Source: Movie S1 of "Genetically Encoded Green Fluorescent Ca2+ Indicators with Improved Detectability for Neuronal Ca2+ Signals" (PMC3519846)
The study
The authors make new variants of the green genetically encoded calcium indicator G-CaMP by mutating earlier versions, and test them in purified protein, cultured cells, rodent brain slices and C. elegans.

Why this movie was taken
It is the test of one variant, G-CaMP6, in a freely moving animal. A C. elegans L1 larva (strain jqEx97, wild-type N2 background) carries G-CaMP6 (green, brighter when calcium rises) and DsRed-Express-1 (red, a reference that does not report calcium), both driven by the unc-4 promoter in the DA cholinergic motoneurons. No stimulus is described. The worm is in M9 buffer on an agar pad under a cover glass. Single panel: green, red and transmitted-light confocal images overlaid. The stage was moved by hand to track the worm, so background shifts may be stage movement. Taken at 15 frames per second with a 40× objective; no clock or scale bar is seen in the frames supplied. The file repeats many frames (1163, about 255 distinct), so real duration is unsure. A companion movie shows a G-CaMP3 worm.

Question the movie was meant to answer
Does the green signal in the DA motoneurons change relative to the red while the worm moves, and if so, where and when?

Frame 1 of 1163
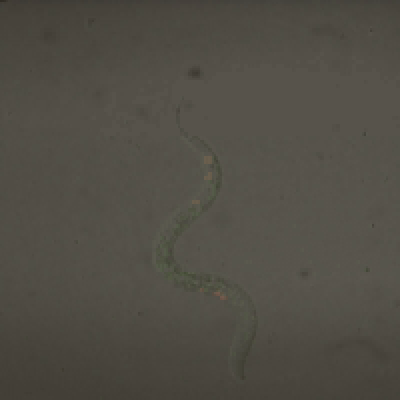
The DA motoneurons, which help this L1 larva reverse, currently show mainly their DsRed reference, with no clear G-CaMP6 calcium peak. The thin whip is the tail and the blunt opposite end is the head. Labelled spots, probably single somata or small clusters, lie along one flank, as expected for the ventral cord: three near the tail and a group in the anterior half. The posterior ones look slightly less red, but in such coarse spots that is weak evidence for higher calcium.

From other work, command interneurons such as AVA excite DA neurons during backward movement. DA axons cross to the dorsal cord and release acetylcholine onto dorsal muscle, while ventral muscle relaxes. Depolarization admits calcium, which should brighten G-CaMP6 but not DsRed, so their ratio can help separate activity from movement and focus changes.

If that flank is ventral, the body is bent ventrally near the tail, dorsally at mid-body and ventrally again toward the head, so dorsal muscle is presumably shortened mainly at mid-body. One posture cannot reveal travel direction. The test is whether DA calcium rises with reversal or local dorsal bending. The diffuse body glow probably includes gut autofluorescence.

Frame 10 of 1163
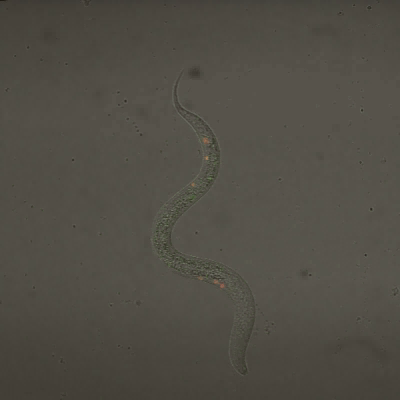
The larva is holding its posture and the DA neurons are near a steady calcium level, so the two fit together: no bend is travelling and no soma shows a G-CaMP6 rise. The body shifts in the field, but nearby debris shifts by about the same amount at each level along the worm. This is mostly stage movement, which also stretches its outline, and not crawling or reversal.

With cells now resolved, the three posterior somata, especially the middle one, still carry a little more G-CaMP6 relative to DsRed than the anterior group, which strengthens the earlier impression. The steady offset could mean higher resting calcium, but also unequal expression or gut signal behind the cells.

Mid-body flecks in the G-CaMP6 channel lie away from the labelled somata, lack DsRed and come and go. They are probably autofluorescent gut granules, not active DA neurons. Frame repeats mean the interval may sample only a few real time points, so a brief transient could be missed.

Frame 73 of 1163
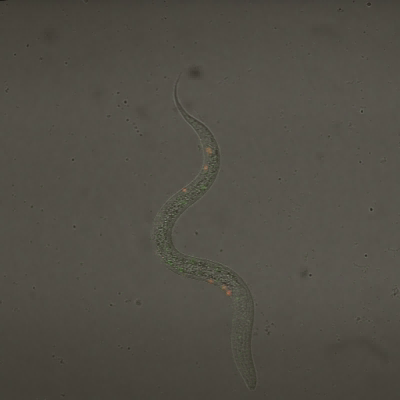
The larva has begun slow forward crawling, and its DA neurons show no clear calcium transient. That fits a cell class mainly used for reversal. After a brief continued pause, the labelled somata glide headward along the body's curves while the debris stays put, so this is real locomotion. The main bends hold nearly still against the pad as tissue slides through them, meaning the bends travel tailward relative to the body. The blunt head advances and its tip swings out of its earlier hook, supporting the head–tail assignment.

In other work, forward crawling is driven largely by B-type motoneurons, with AVB among their command inputs; neither is labelled here. The hindmost DA soma ends slightly higher in G-CaMP6 relative to DsRed, and the next two slightly lower. These shifts are within frame-to-frame flicker and could reflect focus or overlying gut as the cells move. A reversal is still needed to test DA recruitment.

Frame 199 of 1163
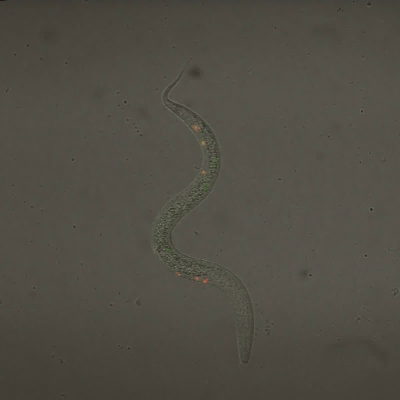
The larva has stopped and switched to reversal, the behaviour expected to recruit its DA neurons. After a near-pause, the head withdraws, the tail pushes backward and the labelled somata slide tailward through nearly stationary body bends, while debris stays put. Motion is slow at first, then steadier. The bends therefore travel headward relative to the body.

The tail folds into a sharper bend, concave on the flank opposite the labelled somata. If those mark the ventral cord, this is a new dorsal bend, as expected if posterior DA neurons excite dorsal tail muscle, probably under AVA drive.

The first hint of a calcium rise is in the hindmost soma. Its G-CaMP6 brightens by roughly half late in the interval while its DsRed barely changes, so the ratio climbs from about 0.34 to 0.45. The second and third somata change less, within their image-to-image flicker, and the anterior group remains strongly DsRed-dominated. The reversal was already well under way before this change appeared, so somatic calcium, or the sensor's report of it, lags the change of direction.

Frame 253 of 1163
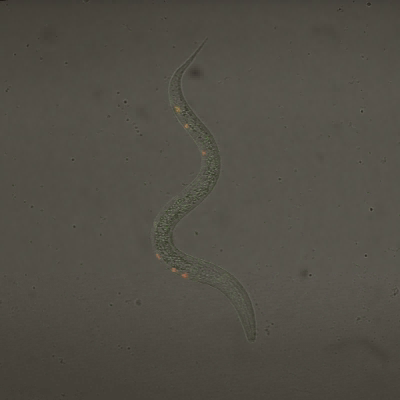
The reversal continues and quickens, so the DA neurons are still in the state in which they should drive dorsal muscle. The head withdraws, the tail tip pushes back and every labelled soma slides tailward past stationary debris, while the main bends hold their place. The sharp dorsal tail bend opens as thicker tissue feeds into it, so it now lies farther up the body.

Calcium is now rising in two separated cells. The hindmost DA soma, passing from the ventral bend to the edge of the dorsal one, keeps gaining G-CaMP6 on a steady DsRed signal (ratio about 0.45 to 0.6). The rear soma of the anterior group, already in the mid-body dorsal bend, gains a similar amount. Both still show more DsRed than G-CaMP6, but the gain builds on the earlier hint in the hindmost cell, which makes flicker an unlikely cause.

The second and third somata, still in or leaving the ventral bend, hardly change, and the two forward anterior cells rise only slightly. That fits DA calcium rising with dorsal bending, although a reversal command reaching cells with different strength would look much the same so far.

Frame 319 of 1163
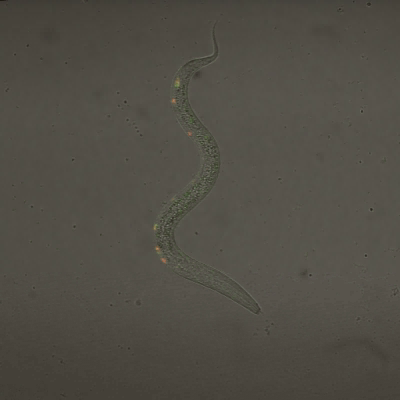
The reversal continues, and DA calcium is now rising at both ends of the worm. As the hindmost DA soma moves into the dorsal tail bend, its G-CaMP6 keeps gaining on DsRed until the two are about equal. The second soma, entering the same bend, also rises (ratio about 0.5 to 0.7) though it is still DsRed-dominated. In the anterior group, now in the mid-body dorsal bend, the rear soma rises to a similar level, the middle one climbs by about half from a lower start, and even the foremost gains a little. The third-hindmost soma, still on the ventral side of the transition, does not change. G-CaMP6 itself brightens while DsRed stays fairly steady, so bleaching of the reference is not the cause.

The tail pushes back and folds ventrally near its tip, starting the next half-wave, while the ventral bend behind the head flattens.

The cells that rise are those in or entering a dorsal bend, and the one that does not is the one still outside it. AVA-driven depolarization shared by all cells, perhaps with local stretch feedback or an intrinsic rhythm, probably admits the calcium.

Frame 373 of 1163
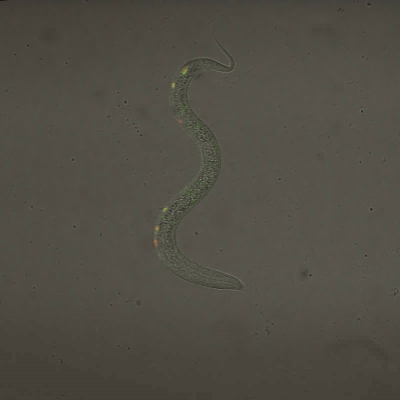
The reversal continues, and the DA calcium rise deepens in most labelled cells. The two hindmost somata gain most: the hindmost now has more G-CaMP6 than DsRed, and the second, sliding tailward to the peak of the dorsal tail bend, reaches about equal levels. The third is only now entering that bend and ends still DsRed-dominated. The tail thus shows a graded order, hindmost first.

In the anterior group, the rear soma, moving past the peak of the mid-body dorsal bend, rises to near equality, and the middle one follows at a lower level. Single-image dips in these cells recover at once and are flicker. The rear soma has been leaving its peak curvature while its calcium still climbs, so the signal does not follow the bend at the soma moment by moment. DA axons run forward, so such a soma could still be driving muscle within that bend; slow accumulation of calcium would look similar. The foremost soma stays DsRed-dominated even at the peak, so curvature alone does not set calcium.

Meanwhile the ventral tail fold deepens and the withdrawing head curves dorsally, consistent with bends passing headward, probably under sustained AVA drive.

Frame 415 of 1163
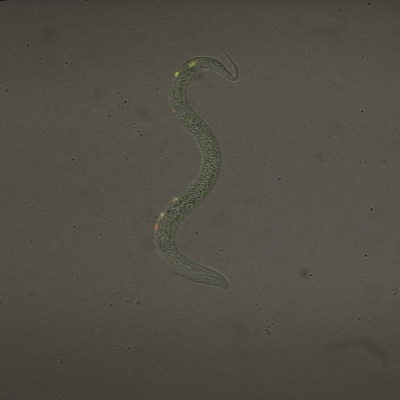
The reversal continues, and DA calcium keeps climbing through the tail while spreading forward. Every labelled soma slides tailward past stationary debris and the head withdraws, while the ventral fold near the tail tip tightens into a hairpin. The hindmost and second somata, both in the dorsal tail bend, now carry clearly more G-CaMP6 than DsRed.

The third soma, having entered the dorsal tail bend, begins to follow. It is a small, dim spot, but its G-CaMP6 rises slightly while its DsRed does not, so its ratio moves towards equality; this is probably an early calcium rise and not simply focus loss. The middle anterior soma also rises, catching up with the rear one, which holds near equality as it moves out of the mid-body dorsal bend. The foremost stays DsRed-dominated.

The rise has therefore begun at different times in neighbouring cells, hindmost before third in the tail and rear before middle in the anterior group. But it is now advancing in tail and anterior cells together. That fits sustained AVA drive shared along the cord, with local rhythm or stretch feedback shaping when each cell joins.

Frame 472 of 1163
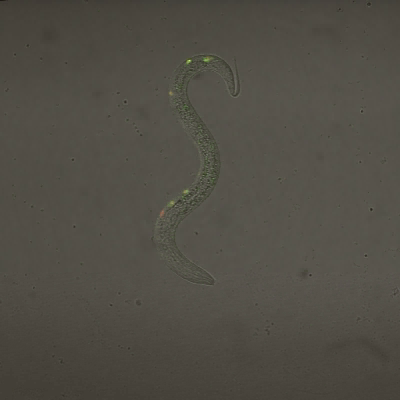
The reversal continues, and DA calcium goes on building in nearly every labelled cell, outlasting passage through the dorsal bend in some. The head withdraws, every labelled soma slides tailward past stationary debris, and the narrow ventral hairpin moves onto thicker tail tissue.

In the anterior group, the rear soma becomes G-CaMP6-rich just as it leaves the dorsal bend for straight or slightly ventral body, and the middle one rises with it. The foremost stays DsRed-dominated, although its weak G-CaMP6 signal may be edging up; low G-CaMP6 expression or a weak response could both explain it, and its DsRed dominance argues against a channel-wide brightening. The rear cell's rise outside the bend fits forward-running axons still driving muscle within it, or a sustained command with slow calcium and sensor decay.

Near the tail, the second soma catches up with the hindmost and both are strongly G-CaMP6-rich. The hindmost spot has unequal G-CaMP6 and DsRed parts, so it may contain two neighbouring DA cells. The third reaches about equal reporter levels within the dorsal tail bend, which supports its earlier rise.

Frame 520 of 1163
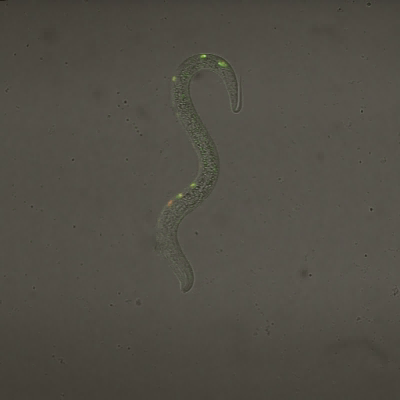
The reversal continues, and DA calcium is now high in five of the six labelled somata. The third-hindmost shows the clearest gain: its G-CaMP6 brightens by about half and overtakes DsRed as it slides along the dorsal tail bend. The hindmost and second rise further, to nearly twice as much G-CaMP6 as DsRed, and the hindmost spot becomes more uniformly G-CaMP6-rich. All three tail cells have thus risen, the third last, as expected if a bend-linked phase travels headward under AVA drive.

The rear and middle anterior somata also rise, although the rear one has left the mid-body dorsal bend. Cells at both ends, in different postures, are climbing together, so a command shared along the cord seems to dominate, with the bend mainly affecting timing. The foremost remains DsRed-dominated, with only a small gain since the start of the reversal.

The tail hairpin is carried backward almost unchanged. The head quickly loses its dorsal curve and its tip hooks ventrally, probably through head motoneurons that are not labelled here, so the swing itself says little about DA activity.

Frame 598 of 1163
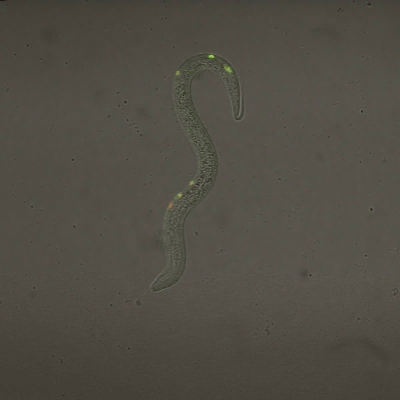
The reversal runs down and ends just as DA calcium reaches its highest level. At first the three posterior somata and the folded tail tip still move backward past stationary debris, then they almost stop. The anterior somata slow sooner and drift slightly headward. That drift could be the start of forward movement, or simply the front of the body shifting as the head swings further ventrally.

The hindmost and second DA cells hold nearly twice as much G-CaMP6 as DsRed, and the third joins them at a similar ratio, so its rise is sustained. The rear and middle anterior somata form a plateau with more G-CaMP6 than DsRed. The foremost is still DsRed-dominated, but its G-CaMP6 is roughly double its starting brightness over a steady DsRed signal, so it responds weakly instead of not at all.

Backward speed falls while calcium holds or still edges up. Somatic calcium therefore accumulates over the reversal and does not track speed closely. Continued AVA drive, slow calcium clearance or sensor decay could maintain it. The dorsal tail bend persists, and the pad may help hold the posture.

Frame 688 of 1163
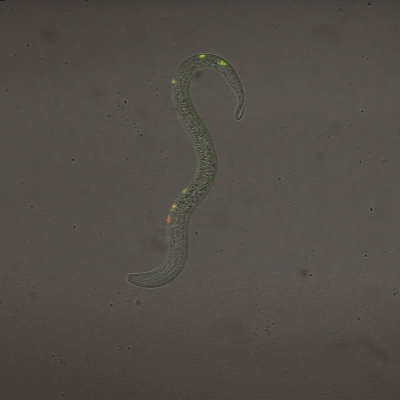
The larva has switched from reversal to slow forward crawling, so the headward drift of the anterior cells was the start of a real change in direction. Those cells move first; the tail somata follow after a near-pause. All then slide headward past stationary debris and nearly fixed bends, while the tail tip is drawn out of its ventral hairpin and the head swings ventrally and advances. AVB and B-type motoneurons, unlabelled here, have probably taken over from AVA and the DA cells.

DA calcium has passed its peak and begins to fall. The middle anterior soma drops most, from G-CaMP6-rich to slightly DsRed-rich, and the foremost loses part of its small gain. The three tail somata decline only modestly, by about a tenth to a sixth in ratio, and stay clearly G-CaMP6-rich. The rear anterior soma falls least. DsRed stays steady, so neither focus loss nor bleaching is needed to explain the shared fall.

The turn in calcium thus accompanies or follows the change of direction, as expected when reversal drive is withdrawn, but slow clearance, sensor decay or residual drive keeps most somata high for now.

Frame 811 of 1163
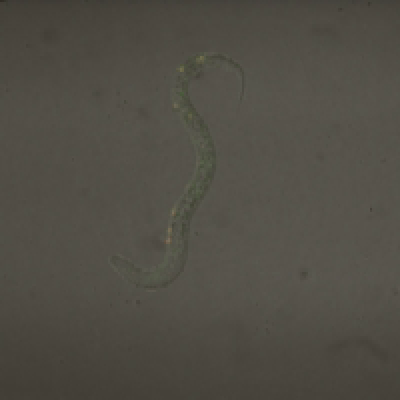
Forward crawling continues, and DA calcium falls in all five responding cells, as expected if AVA drive has been withdrawn. The labelled somata creep headward past stationary debris, then move faster near the end, while the tail is pulled along the dorsal bend and the head swings further ventrally.

The hindmost, second and third somata decline together from strongly G-CaMP6-rich to about equal reporter levels. The rear and middle anterior somata fall to about half as much G-CaMP6 as DsRed, and reach half of their own rise earlier than the tail cells do. G-CaMP6 dims while DsRed holds roughly steady. The progressive trend across many images was present before the coarse compression of the last view, so compression does not explain it. The foremost cell is back near its starting ratio.

The tail cells fade while still around the dorsal bend, so curvature alone does not sustain their calcium; B-type motoneurons, unlabelled here, may maintain that bend. The smooth, shared fall long after the turn fits slow clearance or sensor decay following loss of a common drive. The anterior lead could reflect the forward wave starting at the head, or faster clearance in those cells.

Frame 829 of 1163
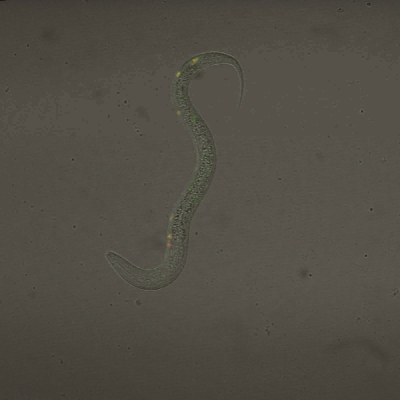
Forward crawling continues near its fastest pace so far, and DA calcium keeps its partly fallen level. All six labelled somata slide headward past stationary debris, the head tip advances and the thin tail is drawn along the dorsal bend, so B-type motoneurons, unlabelled here, are probably still driving the worm. With image detail restored, the three tail somata carry about as much G-CaMP6 as DsRed, well below their level at the end of the reversal. Their decline is therefore real and not a product of the coarse previous view.

They remain richer in G-CaMP6 than the rear and middle anterior somata, which are DsRed-dominated, and the foremost is unchanged. The tail group also began from a somewhat higher ratio, so part of this difference was present before the reversal.

The interval is too short to show further decay. Calcium still differs between cells during forward movement, probably through slow clearance or residual drive in the tail, although unequal expression or focus could contribute.

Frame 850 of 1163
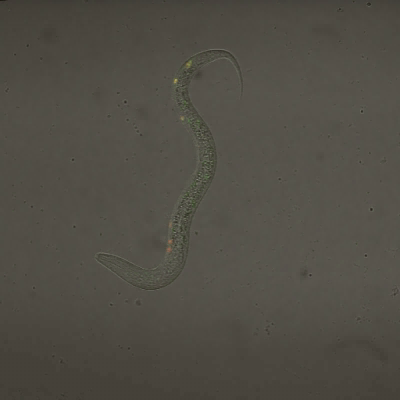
Forward crawling continues briskly, with calcium in the tail DA neurons well down from its reversal level but not yet at rest. All six labelled somata slide headward past stationary debris, the head tip advances and the tail tip is drawn in, while the main bends nearly hold their place. The hindmost, second and third somata hold about equal G-CaMP6 and DsRed, still more than twice their ratio before the reversal. Over this short stretch any further fall is small and within image flicker.

The rear and middle anterior somata stay DsRed-dominated but above their starting ratio, and look dimmer in both reporters, probably through focus. The foremost stays DsRed-dominated. The third soma leaves the dorsal bend for the mid-body ventral one without a clear step in its ratio, so this change of bend does not switch its calcium off at once; nearby gut flecks could add to its signal.

The residual signal in the opposite behaviour fits slow clearance or sensor decay after reversal drive has gone, with some residual drive possible. The head-to-tail difference persists.

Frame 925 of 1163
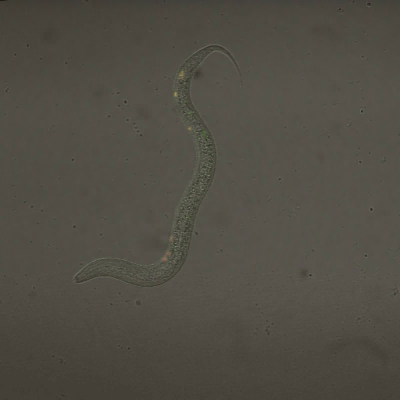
Forward crawling slows, DA calcium drifts further down, and the head begins the next half-wave. All six labelled somata slide headward by similar distances past stationary debris, and the thin tail is drawn in. The head tip, previously bent ventrally, turns progressively dorsally as it advances, probably through head motoneurons not labelled here. In other work, such head bends feed waves that B-type motoneurons pass tailward.

The three tail somata now all become somewhat DsRed-rich, with ratios near 0.8, continuing the slow recovery after the reversal. The third moves into the mid-body ventral bend, where dorsal muscle should be relaxing, while the hindmost and second are still in the dorsal tail bend, yet they fall to a similar level. Local bending is therefore not needed to explain the decline.

The rear and middle anterior somata also lose G-CaMP6 relative to DsRed and approach their starting ratios. They and the foremost stay DsRed-dominated as they near the ventral bend behind the head, with no sign of renewed DA recruitment.

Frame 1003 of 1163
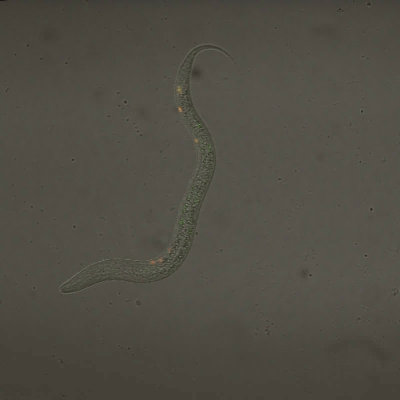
Calcium continues to fall in the three tail DA neurons as forward crawling goes on, the slow recovery expected once reversal drive has faded. The hindmost and second-hindmost somata lose G-CaMP6 relative to DsRed and end clearly DsRed-dominated. The third falls at least as far, its G-CaMP6 dropping by nearly half as it lies in the mid-body ventral bend, and comes close to its starting ratio. Gut flecks stay bright in the G-CaMP6 channel and DsRed is steady in these cells, so neither a general loss of that channel nor focus readily explains the shared fall. A permanently high reporter ratio in the tail cells no longer fits.

All labelled somata keep sliding headward past stationary debris. The second leaves the dorsal tail bend toward the mid-body ventral one, while the hindmost trails behind. The third, already in the ventral bend, is the lowest of the three, so a modest bend-linked part remains possible on top of slow clearance. The anterior three enter or cross the ventral bend behind the head, still DsRed-dominated and near their starting ratios.

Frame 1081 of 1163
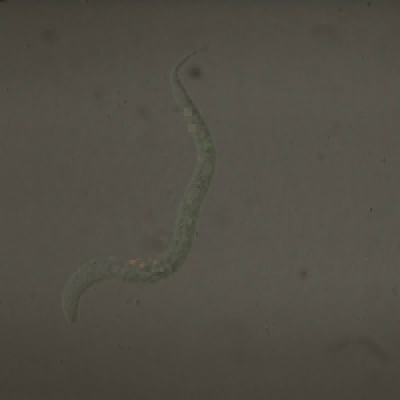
Forward crawling continues and quickens slightly, and the head builds a new dorsal bend. The head tip first advances, then curls increasingly dorsally while all labelled somata slide headward past stationary debris and the thin tail is pulled around its dorsal bend. Head motoneurons and B-type motoneurons, unlabelled here, probably generate and pass on this bend.

Calcium in the two hindmost DA neurons is still easing toward its starting level. Both stay DsRed-dominated, with ratios that drift down a little, to just under 0.6, through image-to-image flicker of similar size. Brief G-CaMP6-rich views do not last and cannot be read as renewed drive. The final view is too coarse to use alone.

The third soma, in the mid-body ventral bend, stays dim and DsRed-rich at its starting ratio, consistent with low calcium there. The anterior three leave the ventral bend toward the new dorsal one, still DsRed-dominated, so forward bending has not visibly recruited them.

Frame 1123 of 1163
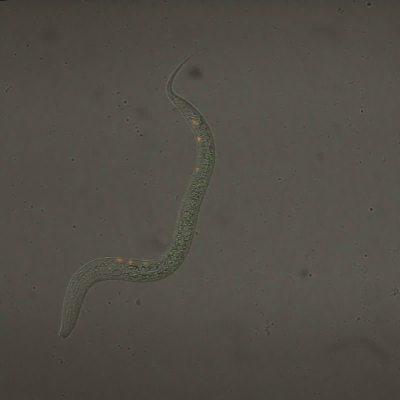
Forward crawling continues while the DA neurons settle close to the state seen before the reversal, with low apparent calcium in the tail. All six labelled somata slide headward past stationary debris. The head tip stops curling dorsally, swings back ventrally and straightens as it advances, leaving the dorsal bend behind it. Head motoneurons and the forward circuit, unlabelled here, probably drive this.

The second-hindmost soma, near the peak of the mid-body ventral bend, and the hindmost, now entering it, both carry about half as much G-CaMP6 as DsRed, only slightly more than before the reversal. Both fit reversal drive having faded, with slow clearance nearly complete; a small bend-linked fall cannot be separated from this.

The third soma is better resolved but still DsRed-rich, so its earlier dimness was partly focus or compression, while its low ratio stands. The anterior three approach the new dorsal bend, still DsRed-dominated. Dorsal bending during forward movement has therefore not visibly recruited them, unlike the rear two during reversal.

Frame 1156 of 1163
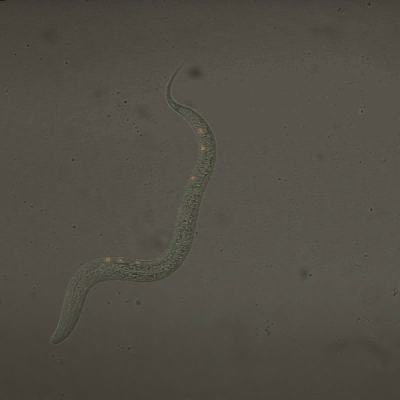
Forward crawling continues, and the DA neurons hold near the low ratios seen before the reversal. The hindmost and second somata carry just under half as much G-CaMP6 as DsRed, and the third about a third. Apparent shared gains and losses between single views are no larger than the flicker present throughout, so they give no evidence of renewed common drive. In the last view gut flecks also fade from the G-CaMP6 channel, which makes that view unsafe on its own, but the low ratio does not depend on it.

All six labelled somata slide headward past stationary debris, the tail is drawn in, and the head advances while still swinging ventrally, probably under unlabelled head and B-type motoneurons. The foremost soma enters the dorsal bend still DsRed-dominated, as do the two behind it, so forward movement still brings no clear anterior DA recruitment. The clear G-CaMP6 rises remain those during the reversal, in the tail and two anterior cells, with a slow and largely smooth decline afterward.

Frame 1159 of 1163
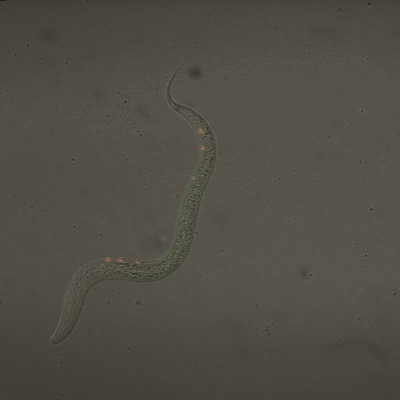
The larva and its DA neurons show no real change over this interval. Body bends, head tip and all six labelled somata keep their positions relative to the debris, so this is probably the same moment repeated, or nearly so, and does not show that forward crawling has stopped.

The useful difference is that gut flecks are visible again in the G-CaMP6 channel, yet the hindmost, second and third somata remain DsRed-rich. Their low ratio is therefore hard to blame on compression, and it matches the level they had settled to over the preceding stretch. It fits low calcium in the rear DA cells during forward movement, as expected once AVA drive has faded. The anterior three also stay DsRed-dominated at the entrance to the dorsal bend behind the head, so there is still no visible recruitment there.

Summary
DA motoneurons receive reversal commands, in other work prominently from AVA (PMC5780044), and excite dorsal muscle through axons that run forward in the dorsal cord. Depolarization admits calcium, which brightens G-CaMP6 but not DsRed. Times are file frames, because repeats make real seconds unsure; if each distinct image is one 15-per-second exposure, 100 file frames last about 1.5 s.

The larva paused, crawled slowly forward, then reversed from about frame 100. DA calcium followed as one slow wave. G-CaMP6 began to gain on DsRed in the hindmost and rear anterior somata by about frame 250, and half-rises came near 350 (hindmost), 400 (second) and 460 (third) in the tail, and near 350 (rear) and 385 (middle) in the anterior group. All plateaued by about 500–600, as the reversal ended. From the hindmost to the middle anterior cell the ratio rose four- to six-fold; the foremost rose only about 2.5-fold and stayed DsRed-dominated.

Forward crawling began near 600, probably driven by unlabelled B-type motoneurons. Ratios then fell smoothly, to half by about 705–720 in the two responding anterior cells and 765–790 in the tail, and were close to their starting values by the end.

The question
Yes. G-CaMP6 changes strongly relative to DsRed while the worm moves. In the hindmost soma the ratio is about 0.35 early, 1.8 at frame 598, 0.8 at 925 and 0.5 at the end, with DsRed nearly constant. The rise falls within the reversal and the decay within forward crawling. The background level of the G-CaMP6 channel is stable, so neither bleaching nor a channel-wide change explains it.

Timing fits recruitment by the reversal command. Local bending may shape when each cell joins, but does not set the level: the rear anterior cell is highest after leaving the dorsal bend, and the two hindmost lose about half their rise while still in theirs. There is one reversal in one worm, ratios flicker between images, and muscle output was not measured. The companion G-CaMP3 worm also shows a smaller ratio rise during its reversal.

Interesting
1. The foremost labelled soma responds only weakly, even at the dorsal bend's peak. It may receive weaker reversal input, express little G-CaMP6, or not be a DA cell: unc-4 reporters also label SAB motoneurons in the ganglion behind the pharynx (PMC1079822), and this group lies about 30% of body length from the head. The weakness is secure, its cause unknown. Identify the cell with landmark markers, then activate AVA optogenetically while measuring its ratio.

2. Tail calcium takes roughly 170–200 file frames after the turn to fall by half, perhaps 2.5–3 s, and anterior cells fall sooner. Residual drive, slow clearance or sensor decay could explain this. I am confident of the lag, not the mechanism. Image AVA and DA cells together, with a faster calcium or voltage sensor, using original time stamps.

3. Within the tail the rise comes hindmost first, as in a headward-travelling phase, yet tail and anterior groups rise together. Other work shows A-type motoneurons can oscillate in phase with their muscle targets without premotor input, while AVA potentiates them (PMC5780044). A shared command plus local rhythm or stretch feedback would fit both. Confidence in the order is moderate, given one reversal. Measure ratio and curvature over many reversals, then impose bends in a microfluidic channel with AVA silenced.

